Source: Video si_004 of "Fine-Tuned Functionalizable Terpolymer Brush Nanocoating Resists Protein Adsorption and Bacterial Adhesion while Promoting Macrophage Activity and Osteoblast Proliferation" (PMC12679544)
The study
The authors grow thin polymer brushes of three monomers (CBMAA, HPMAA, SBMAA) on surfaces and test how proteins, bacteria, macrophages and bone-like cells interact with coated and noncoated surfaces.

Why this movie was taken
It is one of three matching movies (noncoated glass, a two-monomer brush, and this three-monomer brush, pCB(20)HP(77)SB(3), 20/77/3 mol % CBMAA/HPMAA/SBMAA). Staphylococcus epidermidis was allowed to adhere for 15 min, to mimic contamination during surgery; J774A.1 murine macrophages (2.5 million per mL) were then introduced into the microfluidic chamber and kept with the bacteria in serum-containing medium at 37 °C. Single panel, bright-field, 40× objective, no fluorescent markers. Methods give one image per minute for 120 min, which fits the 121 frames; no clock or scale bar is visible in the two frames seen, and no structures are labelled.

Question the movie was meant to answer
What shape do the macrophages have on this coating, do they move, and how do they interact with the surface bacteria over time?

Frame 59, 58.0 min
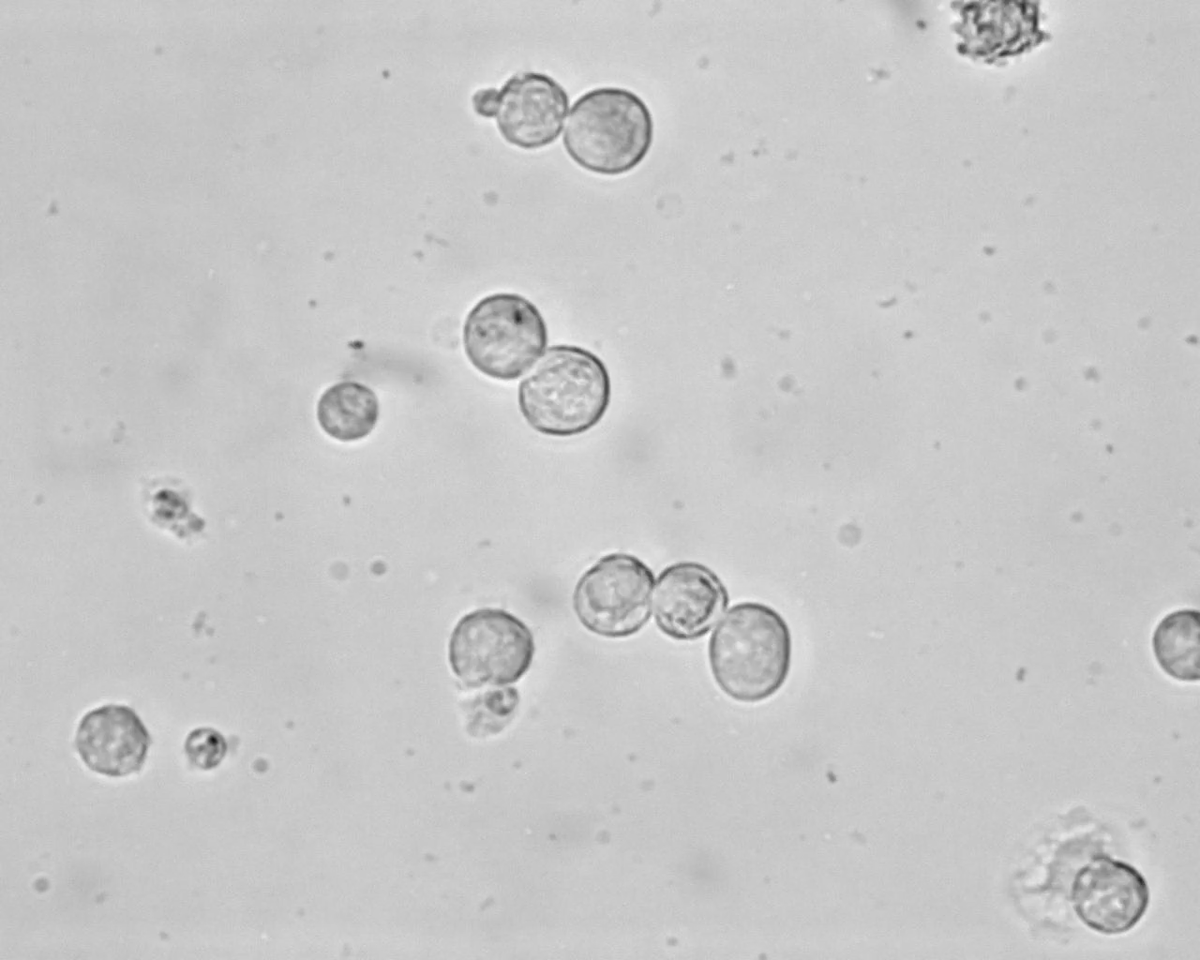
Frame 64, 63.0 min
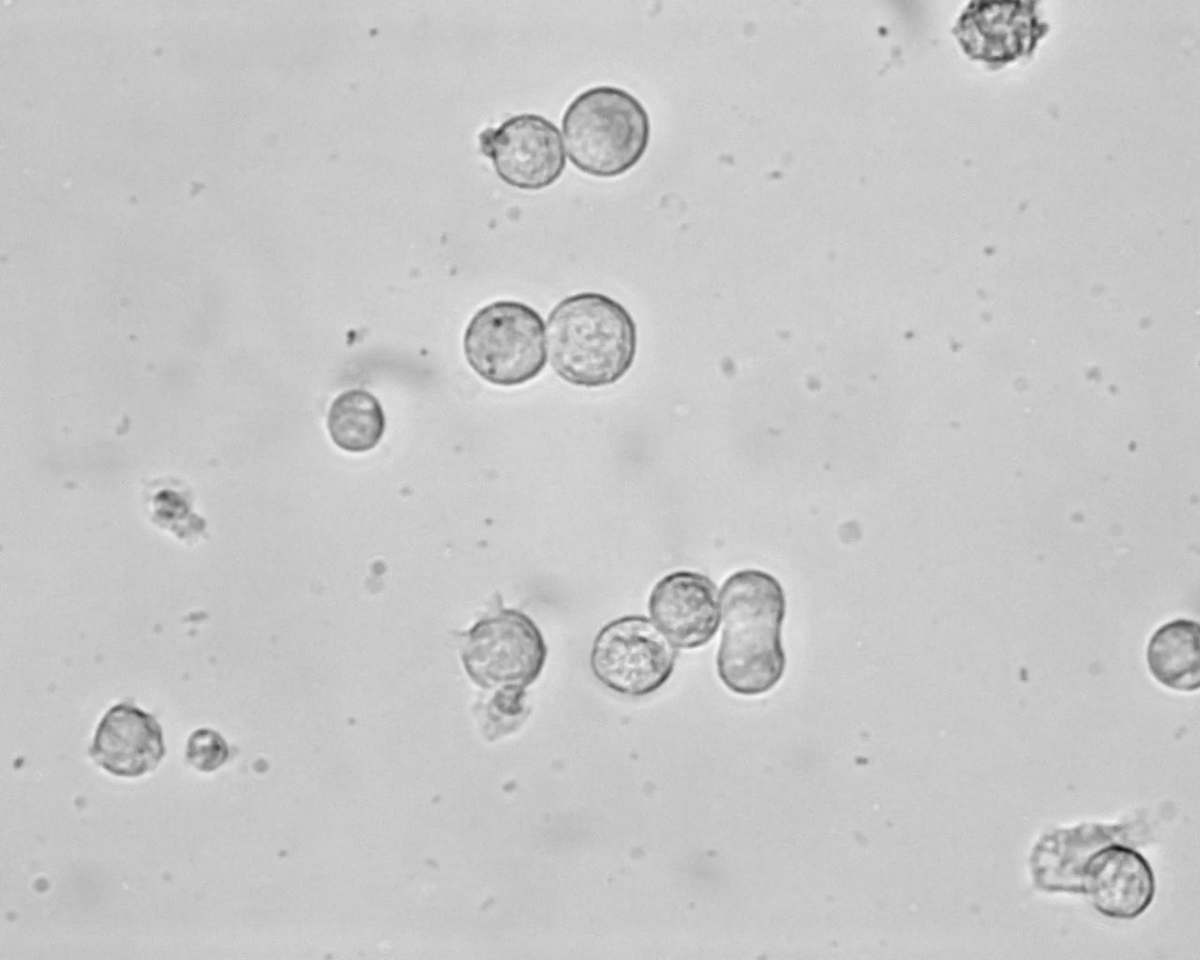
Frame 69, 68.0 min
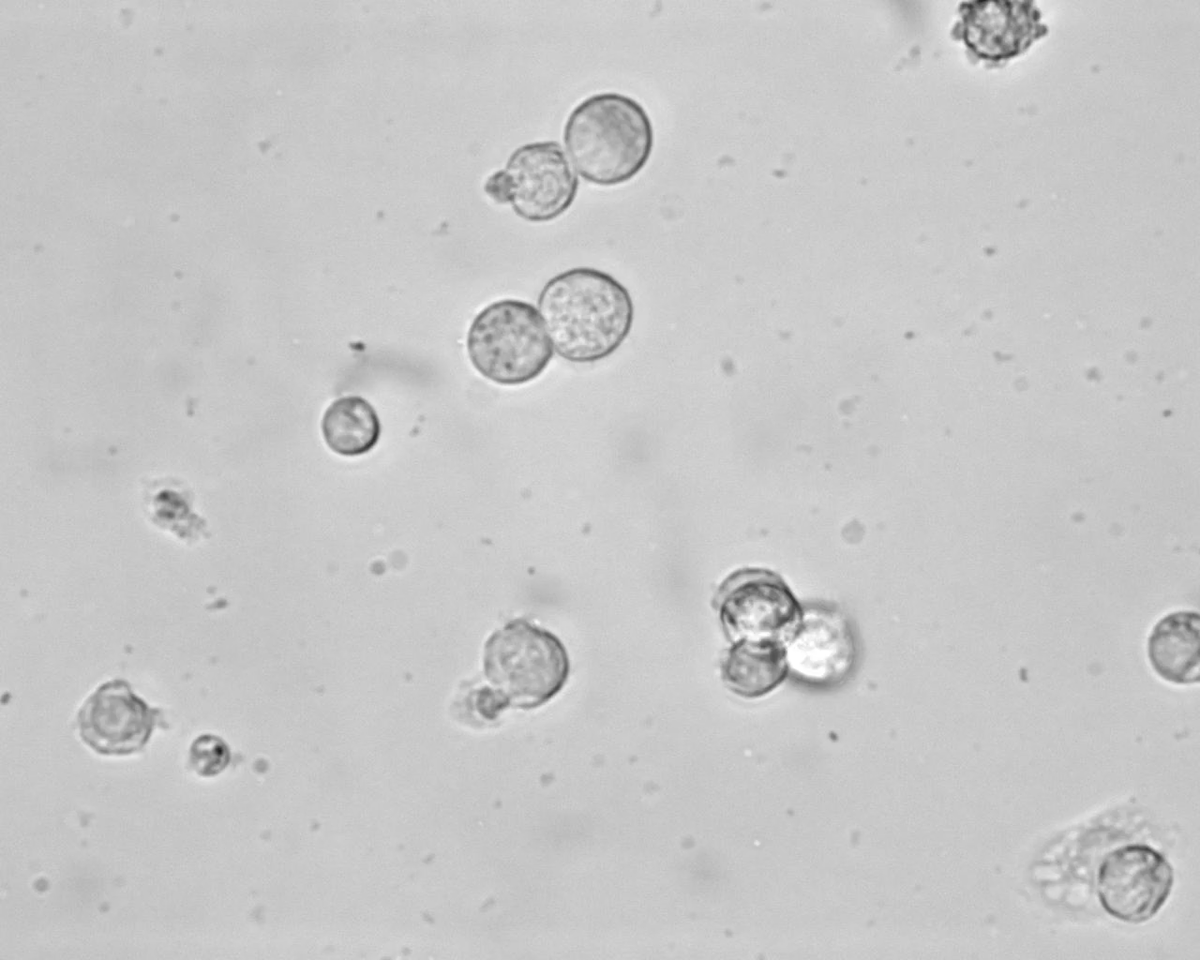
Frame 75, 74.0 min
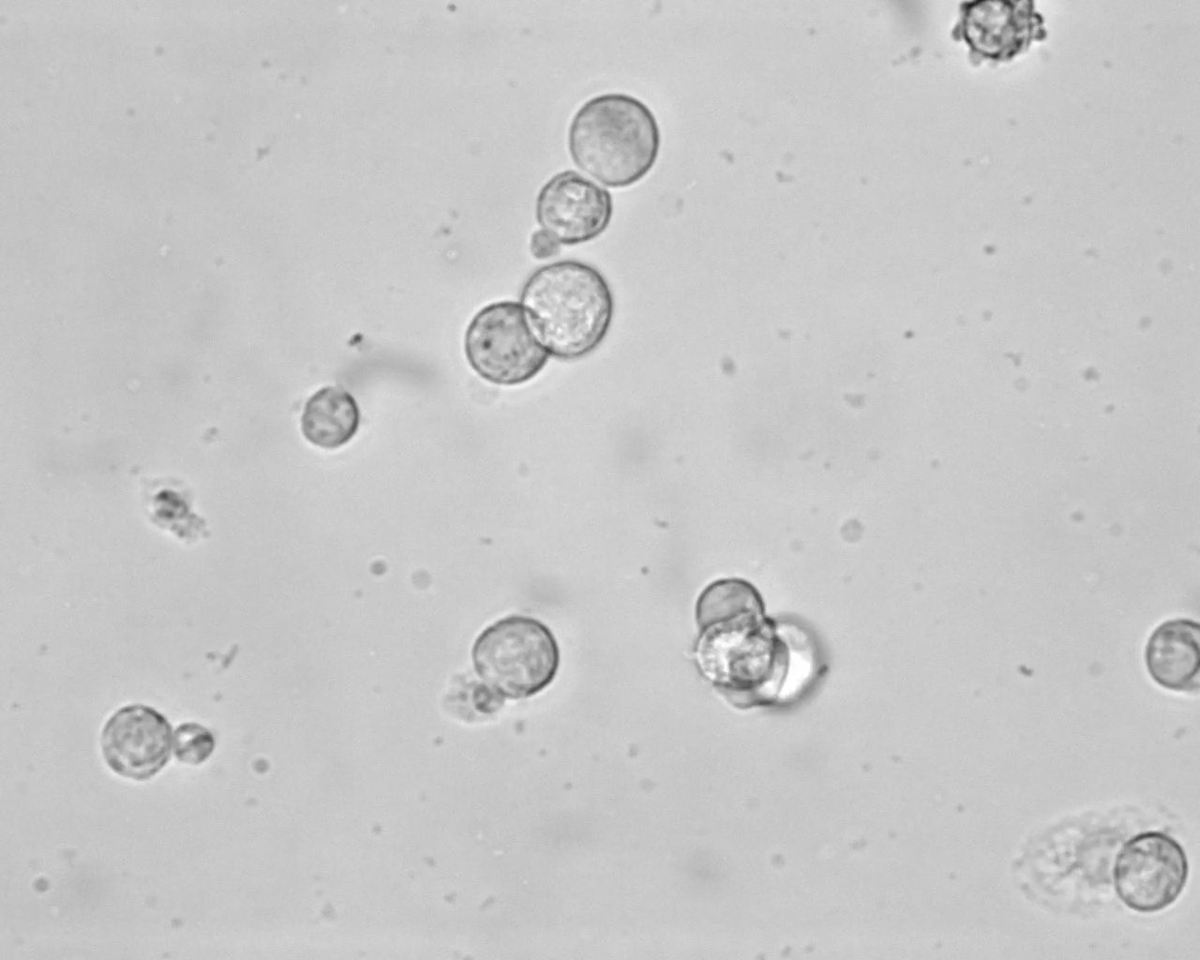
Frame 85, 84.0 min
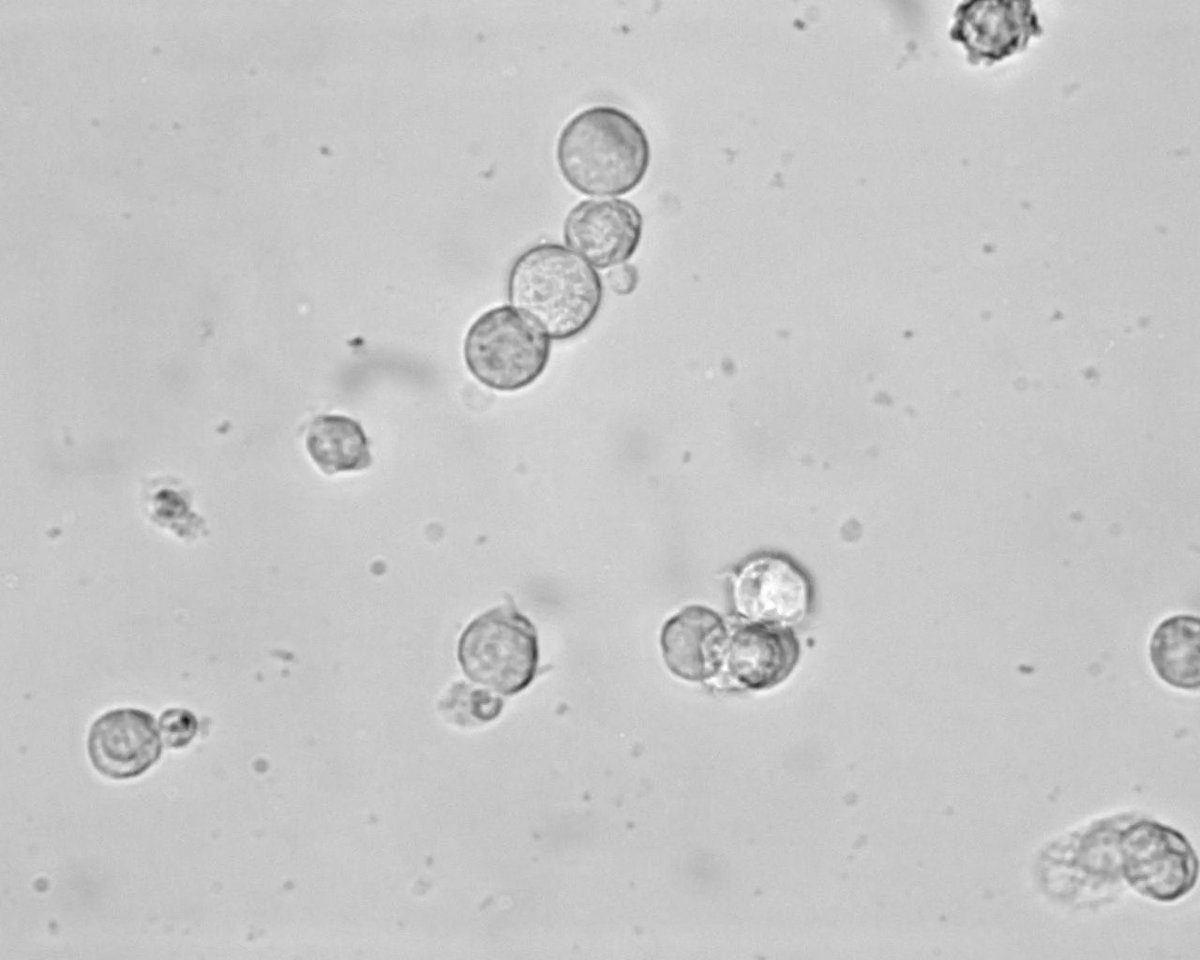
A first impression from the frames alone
Divisions appear to run across the cell-cell contact axis, with a neighbour near the furrow. In the frames, the trio's end cell elongates (54-63 min) roughly across the line to its neighbour, which touches it near the waist. The chain's end cell furrows at 92 min with its lobes side by side across the chain, and the satellite-bearing neighbour ends up touching both daughters. At 120 min the two bodies of the large granular cell also project to either side of the chain. In epithelia, contacts are known to orient spindles parallel to the contact plane. Here macrophages have little substrate grip, so a neighbour may be the main polarity or mechanical cue (inference). With n=3 and rolling cells, chance or passive rotation remains possible.

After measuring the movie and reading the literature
Neighbouring cell ends up in the division furrow
In three clear macrophage divisions on slippery coatings the touching neighbour sat at the waist as the cell pinched in two, but in two of the three it began at an oblique position and moved there while the cell stretched, so the movies do not show that the neighbour set the division direction.

Macrophages on these brushes barely grip the surface. They stay round, roll and collect in clumps, as the paper's control images also show, and a few divide while touching a neighbour. The first reader noticed that these divisions run across the line joining the two cells and suggested that the neighbour orients the division.

The tests that would settle this cannot be run: no spindle is visible, no isolated cell divides clearly, no surface is labelled and depth is unknown. What can be measured is the outline.

The end state is real in 3 of 3 clear divisions: the trio, the chain's end cell and a doublet in the binary-brush movie that was not in the original list. The listed granular cell is weaker: its axis starts largely along the optical axis, and the movie ends before separation.

Timing changes the interpretation. At first clear elongation the angles to the neighbour were about 50 degrees (trio), 78 (chain) and 49 (doublet); at furrowing 71, 88 and 72. A second trace agreed for trio and doublet. The starting angles are what random axes in space would give (p=0.45). Between the two stages the trio and doublet axes turned by at most 4 degrees in the image while the contact turned by 25 and 22; in the chain both turned together. The neighbour's offset along the axis fell from 56 to 22 pixels and from 58 to 26, where uniform stretching would have raised it to 74 and 66.

So in 2 of 3 divisions the neighbour came to the waist during elongation. Whether it was carried there is untested. Equator-directed cortical flow or settling into the concave waist could do it. Random rolling could too: shifts of this size occur in 8-12% of three-minute and 22-62% of six-minute windows between divisions, and the joint chance is 0.037 to 0.093 depending on the baseline. The chain cell, already at 78 degrees, remains compatible with prior orientation. Glass showed no division in the sampled frames.

The source paper's text, Figure 5 and Figure S9 cover shape, mobility, washing and clumping, not divisions. The nearest known result is in Dictyostelium, where attached neighbours, beads and fixed cells are carried to the furrow by cortical flow. Contact-oriented spindles are also known, with cadherin controls. What is left as new is the setting only: a small, suggestive case in a mammalian macrophage line. Orientation by the neighbour is not supported.

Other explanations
1. Random axis plus passive rolling of clumps: about 35%. For: large baseline drift, joint p as high as 0.093, n=3; by geometry 64% of random 3D axes exceed 50 deg. Against: the axial offset falls at every step in trio and doublet.
2. Neighbour contact orients the spindle before anaphase (first reader): about 15%. For: chain cell 78 deg at onset (1 of 3); the granular cell may divide out of the contact plane; furrow-stage angles p=0.05 (3D). Against: trio and doublet begin near 50 deg (2 of 3), onset p=0.45 (3D). Spindles are not visible, so a weak bias is not excluded.
3. Fit or projection artefact: about 5%. Two fits agree for trio and doublet and the change is visible by eye. The chain was measured by only one valid fit. Vertical tilt is unmeasured.
Separately, the granular cell may be blebbing or dying rather than dividing: open.

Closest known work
PMC6562445 (opened, passages), Tanaka 2019, nearest: in Dictyostelium a neighbour attaches by chance and is guided to the furrow by cortical flow; beads and fixed cells also move there. Same: attached neighbour goes from off-furrow to furrow (2 of 3 here). Differs: amoebae with direct tests, neighbour crosses the furrow. Left as new: only the setting, a mammalian macrophage line on a non-adhesive brush, without mechanism.
PMC5216124 (opened, passages), Gloerich 2017: E-cadherin/LGN orients spindles relative to contacts; in DE-cadherin S2 pairs spindles are biased perpendicular to junctions, and parental L-cells are random. By that wording the S2 geometry is along the line between cells, opposite to the first reader's claim. Differs: labelled spindles, cadherin controls.
PMC5735089 (abstract only): Dictyostelium division without substrate adhesion.
PMC6959978 (abstract only): division angle corrected in telophase in epidermis.
No macrophage case was found in checks.

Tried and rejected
Threshold segmentation merged touching cells. Radial tracing failed for the chain's neighbour, so its angles in a check were discarded and redone with ellipse fits. A long baseline run returned nothing and was replaced by ring matching. Axis angles before an aspect ratio of about 1.1 are noise and were not used to claim spindle rotation. The granular cell's angle was not measured because the bodies overlap in depth. The joint chance test does not firmly separate a directed slide from random rolling. No isolated-cell division was found as a control.

